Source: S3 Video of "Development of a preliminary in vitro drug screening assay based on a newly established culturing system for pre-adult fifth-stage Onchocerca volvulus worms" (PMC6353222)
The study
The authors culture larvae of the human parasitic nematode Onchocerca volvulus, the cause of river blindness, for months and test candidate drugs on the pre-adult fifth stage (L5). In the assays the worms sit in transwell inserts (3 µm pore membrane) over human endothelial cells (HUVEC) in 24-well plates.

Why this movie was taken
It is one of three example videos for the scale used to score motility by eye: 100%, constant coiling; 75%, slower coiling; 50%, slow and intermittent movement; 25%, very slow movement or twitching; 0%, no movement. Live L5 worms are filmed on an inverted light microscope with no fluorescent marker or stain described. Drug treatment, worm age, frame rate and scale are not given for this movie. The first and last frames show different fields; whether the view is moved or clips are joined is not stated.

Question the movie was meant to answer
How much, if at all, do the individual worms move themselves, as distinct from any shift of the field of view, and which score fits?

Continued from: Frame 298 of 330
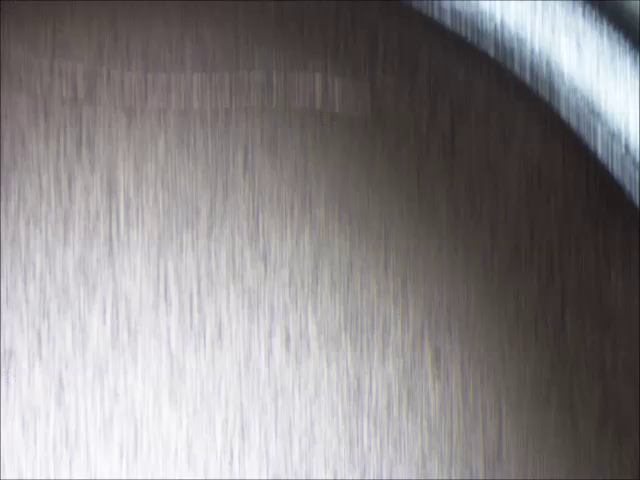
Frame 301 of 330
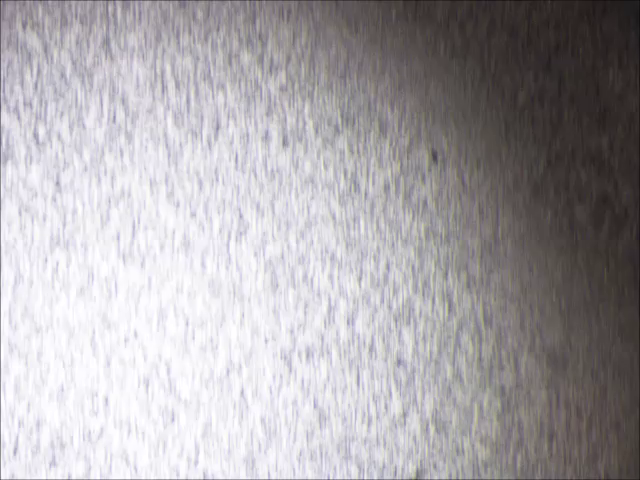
No worm can be scored here, because the pan has carried the crossing worm and the thin body beside it out of view and left mostly bare porous membrane. Their disappearance is not crawling: the curved edge of the insert leaves with them, and the membrane texture is drawn into streaks along the same line. The streaks are shorter by the end, so the pan is slowing. One compact dark speck, with no length or bend, is probably debris, but a second dark point just entering at the edge of the view is probably a worm's tip, too short and blurred to judge.

The worms therefore seem unevenly spread over the membrane, but whether they gathered by their own activity or simply settled where they were placed cannot be told here. The scores stand untested: about 25% for the looped worm from its earlier slow bending, and 0% for the crossing worm while it was in view.

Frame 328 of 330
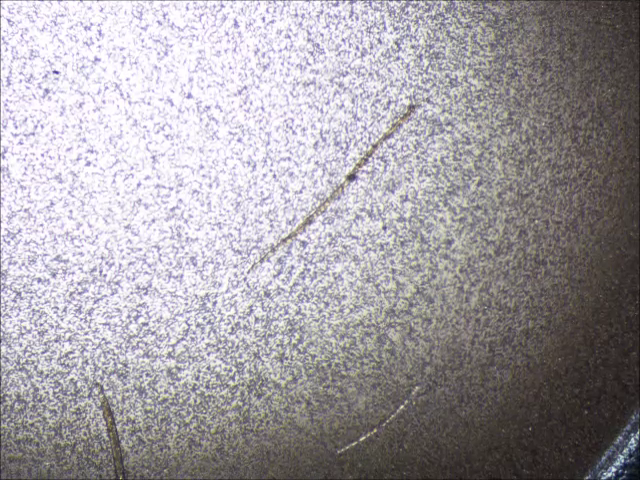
The isolated worm now in view is at rest, extended in a nearly straight line. Through two fast pans with almost still views after each, its tip and the dark spot along its body keep the same spacing from a membrane speck, so nothing is bending, twitching or crawling. Its muscle is probably quiet or evenly relaxed, with internal pressure and cuticle keeping it straight. The dark spot may be attached debris or dense tissue.

A second worm's end keeps its angle too. The fine, broken bright line near the wall also stays fixed, but may be a scattering cuticle or debris and should not be scored. Both worms fit 0% here, though paralysis, death or rest between rare twitches could look alike.

Overall, one worm bending very slowly among still neighbours is much less movement than in the study's own 50% example, where whole bodies straighten and refold. The well therefore fits 25%, very slow movement, better than 50%.

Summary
Pre-adult *O. volvulus* worms bend when motor neurons contract longitudinal muscle on one side of a pressurised, cuticle-covered body. The assay therefore reads nerve, muscle and energy supply together. Only one worm clearly moved. From frame 1 to about 113 it reshaped a loop near one end, carried its free tip through an arc of several body widths and shifted the crossing point back along its trunk. It nearly paused around frames 119–140. It then turned its tip slowly the other way, by about two thirds of a body width up to frame 212, while the loop leaned toward the wall by about one body width up to frame 250. This creep was almost continuous and slowed near the end. A blurred segment that slid beneath its trunk is probably part of the same worm. The neighbours stayed fixed to the membrane: the crossing worm in two sharp views (about frames 265–295) and the isolated straight worm by frame 328. The view panned repeatedly, carrying worms and membrane together. Each picture is held for about three frames, so 330 frames hold only about 110 moments; times in seconds are unknown.

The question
The movie answers this well for the worms seen long enough. The looped worm moves itself: its loop and tip change shape relative to the wall and neighbours, which panning cannot do. The other clearly judged worms do not, and fit 0% while in view. Most displacement after frame 113 is the moving view, and the bodies at the end are different worms, not relocated ones. The best score is 25%, very slow movement. The study's other two examples are labelled 100% (constant coiling) and 50%; in the 50% example, sampled at the same frame spacing, whole bodies straighten and refold and roughly two to three times more of the image changes than in this movie's most active first 60 frames, with a larger gap later. The looped worm's sweep up to frame 113, taken alone, could be placed between 25% and 50%. Unknown playback rate and short viewing of several worms limit the scores, 25% is inferred by comparison, and 0% does not prove death.

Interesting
1. The looped worm bends mainly near one end, while its trunk stays comparatively still. Motor control there may be more active, or friction may restrain the trunk. I am fairly sure of the pattern, less so of its extent, because the blurred segment that slid by several body widths may be its other end. Track curvature along whole, uncrowded worms in a fixed view, and identify head and tail.

2. Between frames 181 and 250 the looped worm looks at rest from one picture to the next, yet its loop keeps leaning in one direction. A scorer glancing at a panning view could call it 0%. I am confident of the motion, not of its cause: slow muscle tone or passive settling. Fixed-view time-lapse, with killed worms as controls, would separate them.

3. The active worm is roughly twice as thick as the isolated still worm, but the crossing worm is nearly as thick as the active one and did not move. Thickness alone therefore does not explain activity; sex, developmental stage, health or chance may. Body region and focus affect these widths. Measure width, sex and motility in individual worms, then stimulate the still ones and assay their metabolism.

